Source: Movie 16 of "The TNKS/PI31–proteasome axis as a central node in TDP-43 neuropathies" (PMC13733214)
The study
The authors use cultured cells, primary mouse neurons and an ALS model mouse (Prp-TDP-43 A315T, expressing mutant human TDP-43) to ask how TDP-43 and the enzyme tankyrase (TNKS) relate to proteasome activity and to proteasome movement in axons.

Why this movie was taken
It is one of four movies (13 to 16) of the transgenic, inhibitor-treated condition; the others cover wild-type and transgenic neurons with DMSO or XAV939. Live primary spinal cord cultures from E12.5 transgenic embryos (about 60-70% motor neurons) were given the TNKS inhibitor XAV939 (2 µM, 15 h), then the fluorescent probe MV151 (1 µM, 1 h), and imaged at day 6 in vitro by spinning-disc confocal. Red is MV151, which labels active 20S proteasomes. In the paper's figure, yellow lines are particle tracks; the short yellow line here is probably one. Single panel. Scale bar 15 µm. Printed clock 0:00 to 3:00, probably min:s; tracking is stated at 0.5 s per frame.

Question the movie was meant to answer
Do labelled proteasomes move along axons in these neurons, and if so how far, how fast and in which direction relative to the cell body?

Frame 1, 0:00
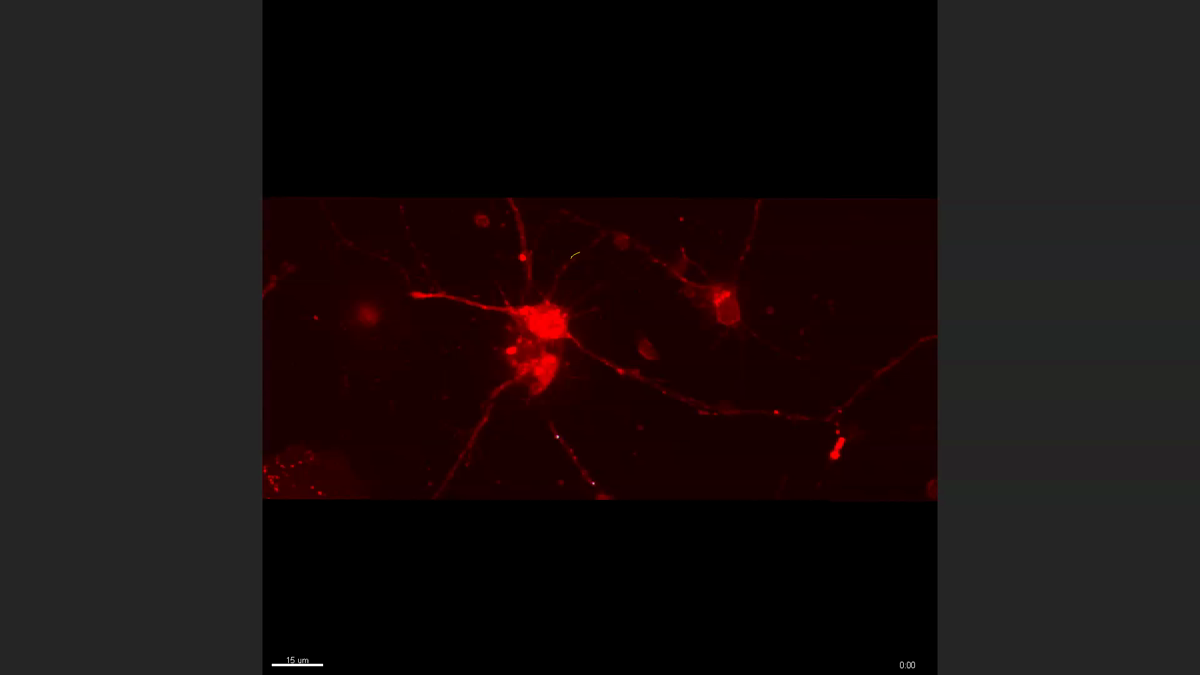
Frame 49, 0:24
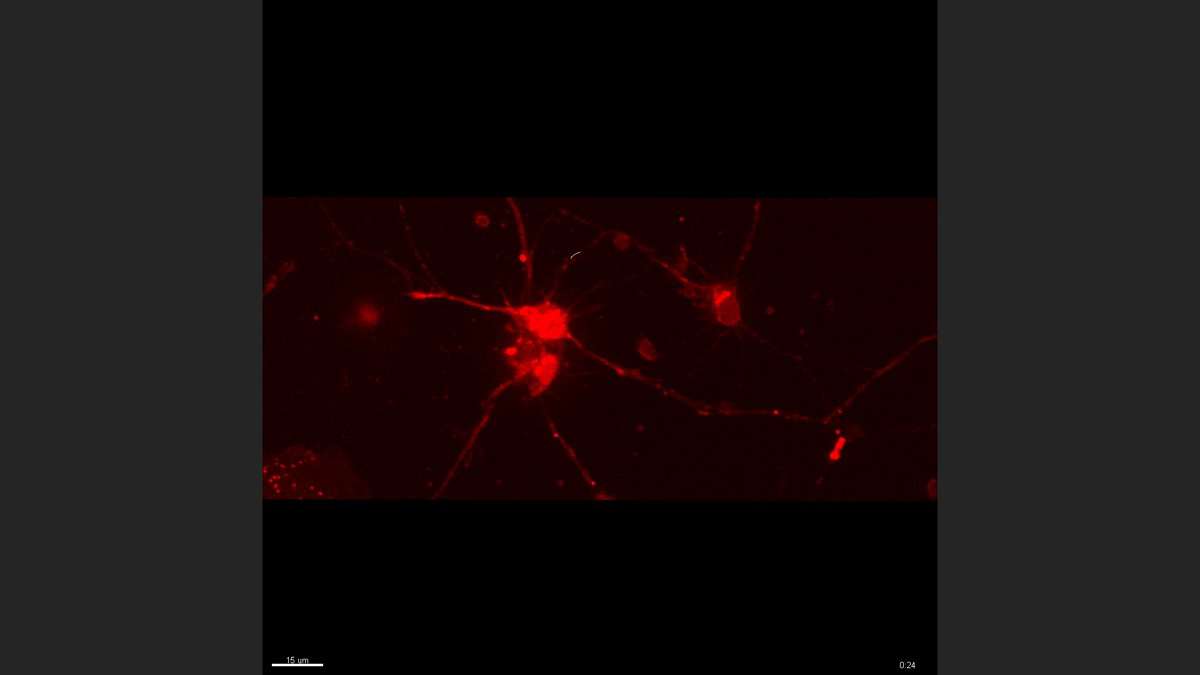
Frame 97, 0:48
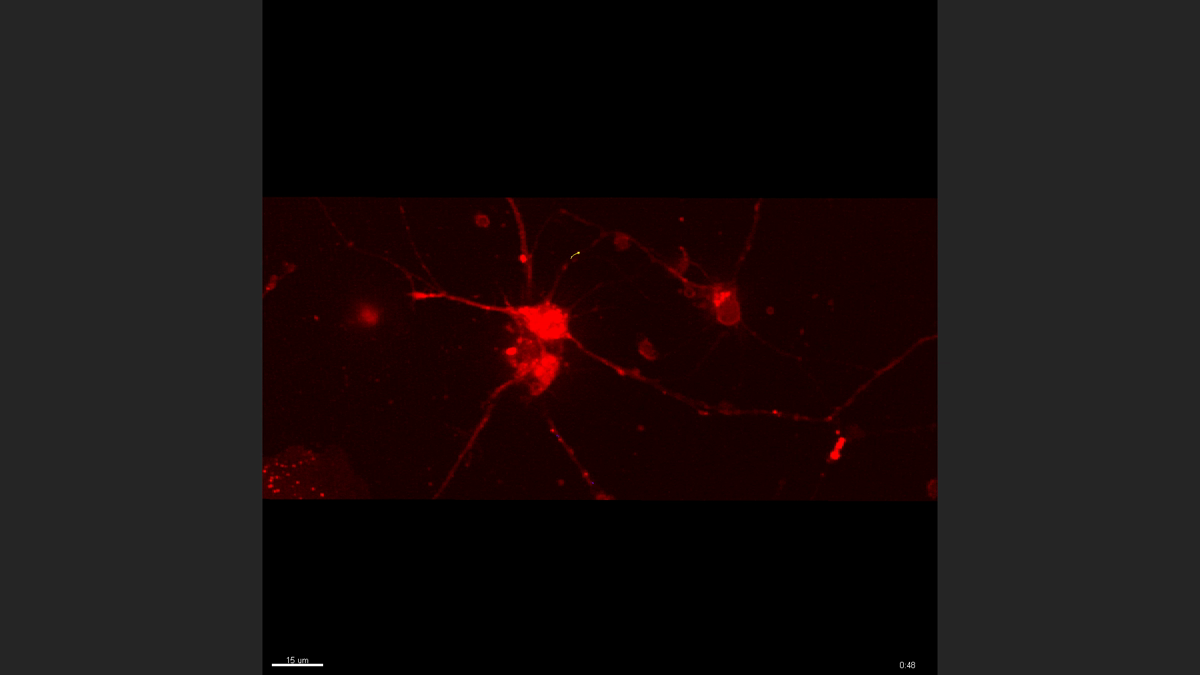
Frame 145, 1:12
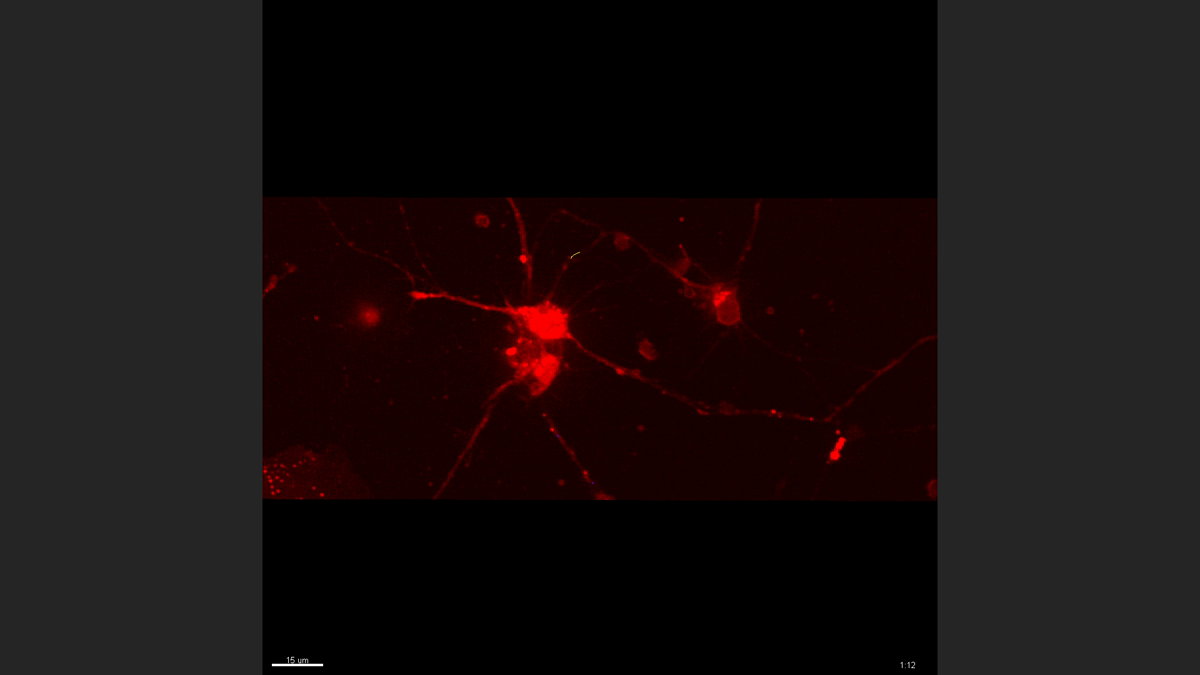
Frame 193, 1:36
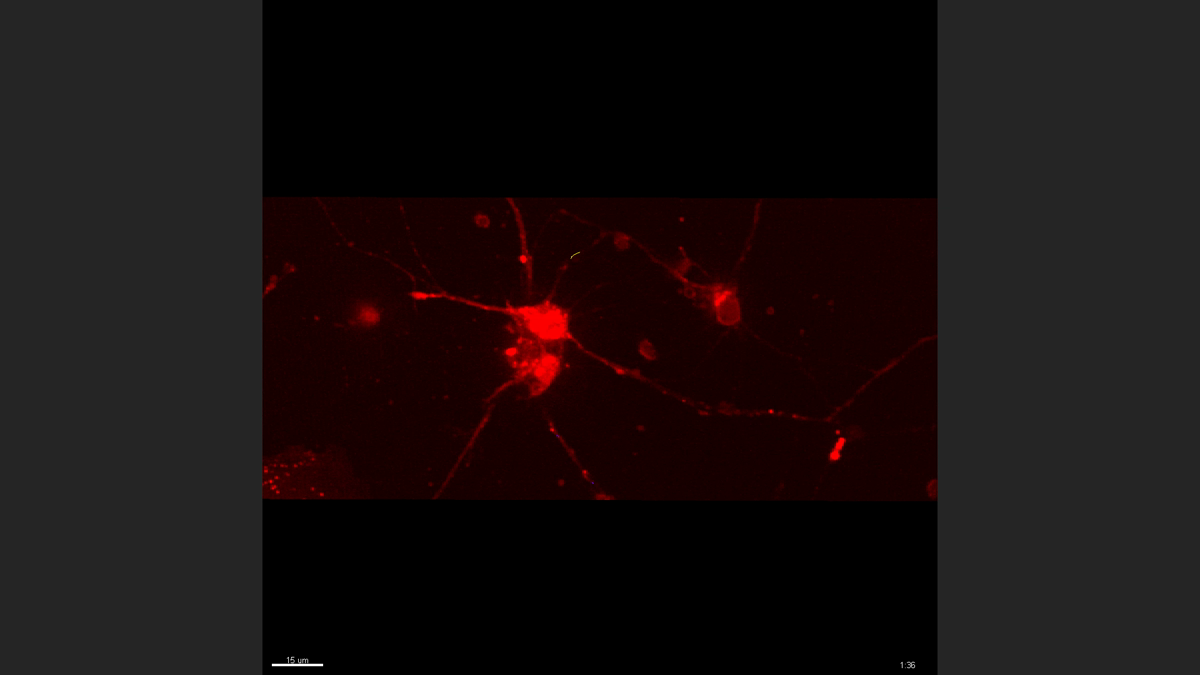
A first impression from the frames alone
Mobile proteasome clusters move almost only toward the clump, past neighbours that stay put. Frames: at least seven clusters move inward by 3-15 µm at about 0.2-0.35 µm/s, averaged over 6 s image steps. On the lower neurite one cluster covers about 15 µm by 1:12 and passes the upper bright punctum, which is not moving at that time. On these two neurites the only outward candidate is one doubtful faint punctum. Stationary neighbours rule out neurite shortening as the cause. Known: in axons with uniform plus-end-out microtubules, inward movement is mainly dynein-driven and is typical of maturing endolysosomes and autophagosomes. Inference: the visible mobile clusters could be proteasomes on, or inside, degradative carriers going home, while outward supply may travel as dim or diffuse material that is not resolved. The bias could also come from these few neurites, from mutant TDP-43 or from XAV939; this movie cannot separate these.

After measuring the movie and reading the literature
Labelled axon spots run mainly toward cell clump
On two of six nerve processes measured in this movie, all bright proteasome-probe spots that travel (at least six separate ones) head toward the nearby cell clump, an inward tilt the paper already reports as 68% for this condition, while processes in its other movies show inward, balanced or outward traffic.

First, what could not be tested: the motor, the cargo, which neurites are axons, and which cell they belong to. No dynein inhibition, organelle marker or axon marker accompanies these movies, so what follows concerns direction only.

The first reader saw bright proteasome-probe spots moving almost only toward a cell clump. The pixels confirm it on two neurites. The file holds about thirty real images six seconds apart, padded with blends. Kymographs show slanted inward lines crossing upright lines of spots that stay put, with negligible drift. Linking gave seven of seven tracks inward; two probably follow one spot, so at least six of six separate spots. A measure that needs no tracks put inward over outward at 1.77 and 2.06, outside shuffled ranges, in both halves of the movie.

Several measurements narrow this. Four other neurites in the field are balanced, and so is the long neurite beyond its fork. Two faint outward tracks appear on other neurites at the most permissive setting. Outward test spots as bright as the real ones would have been noticed, but dim ones would not. The claim therefore covers bright spots on two of six neurites, before the fork.

Elsewhere the pattern is mixed. Of seventeen neurites in five other movies, four lean inward, three outward and ten neither way. Inward ones include a wild-type neurite with drug and a transgenic one without, while untreated wild type shows visible two-way traffic. Mutant TDP-43 plus XAV939 is thus neither needed for the bias nor sufficient.

The likeliest reading is ordinary dynein-driven transport in two neurites that happened to run strongly inward; this is inference. The word inward itself is less certain for the lower neurite, which ends at another bright body at the field edge.

The source paper already reports the tilt: 68% retrograde in this condition against 47% in untreated wild type, with a tentative compensatory explanation. Six of six fits 68% (chance about 0.10). Its plotted figures could be read only through text and legends; supplementary Figs S3, S5 and S6 were seen and none shows this experiment.

Degradative organelles remain a reasonable guess for the cargo: Rab7 late endosomes move mainly somaward at 0.40 µm/s, close to the 0.2-0.35 µm/s here. Probe binding outside proteasomes is equally untested. LAMP1 or LC3 with a tagged 20S subunit, and a competing inhibitor before MV151, would decide. The observation is sound, its meaning ordinary and largely in print.

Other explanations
1. Cargo identity: proteasomes on or in late endosomes, amphisomes or autophagosomes (about 35%; compatible with the best explanation). For: discrete, stop-and-go, inward; Rab7 endosomes in cultured neurons move mainly inward at 0.40 µm/s. Against: no organelle marker; two-way or outward bright spots elsewhere. UNTESTED.
2. Probe signal outside proteasomes, such as endolysosomal uptake or cathepsins (about 20%). For: vinyl sulfones are established cathepsin inhibitors (abstract). Against: no evidence about MV151 itself found. UNTESTED: needs a competing proteasome inhibitor before MV151.
3. Mutant TDP-43 or XAV939 as the cause here (about 20%). For: paper's 47, 59, 46, 68% series. Against: same bias in a WT-XAV and a Tg-DMSO neurite; mixed in M13 and M14.
4. Inward is anterograde from a distant cell (about 15%, higher for the lower neurite). UNTESTED.
5. Drift, shortening or blending (under 3%): excluded by still spots, drift and settled frames.

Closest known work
PMC13733214 (opened; nearest): same probe, cells and drug; pooled 68% retrograde. Left as new: only the per-neurite view (2 of 6 neurites, 6 of 6 spots inward), which is compatible with that figure. It cites earlier work that PI31 links proteasomes to dynein light chain; that paper was not found or opened.
PMC5235353 (opened, passages): Rab7 late endosomes move mainly somaward at 0.40 µm/s, and amphisomes are described as exclusively retrograde. Same direction, similar speed; different marker, no proteasome probe.
PMC6385319 (abstract only): Rab5 endosomes, bidirectional with strong retrograde bias; different cargo.

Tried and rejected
Automatic linking as sole evidence: it missed all outward test spots on the lower neurite, so lag correlation was added. Seven tracks as seven particles: two overlap. A ring look of one punctum: raw red channel shows a solid spot. Fixed white or purple dots on the lower neurite: overlay or display, not cargo. M14 path F mistraced and dropped. An inward bias in the whole field: four other neurites and the segment beyond the fork are balanced.

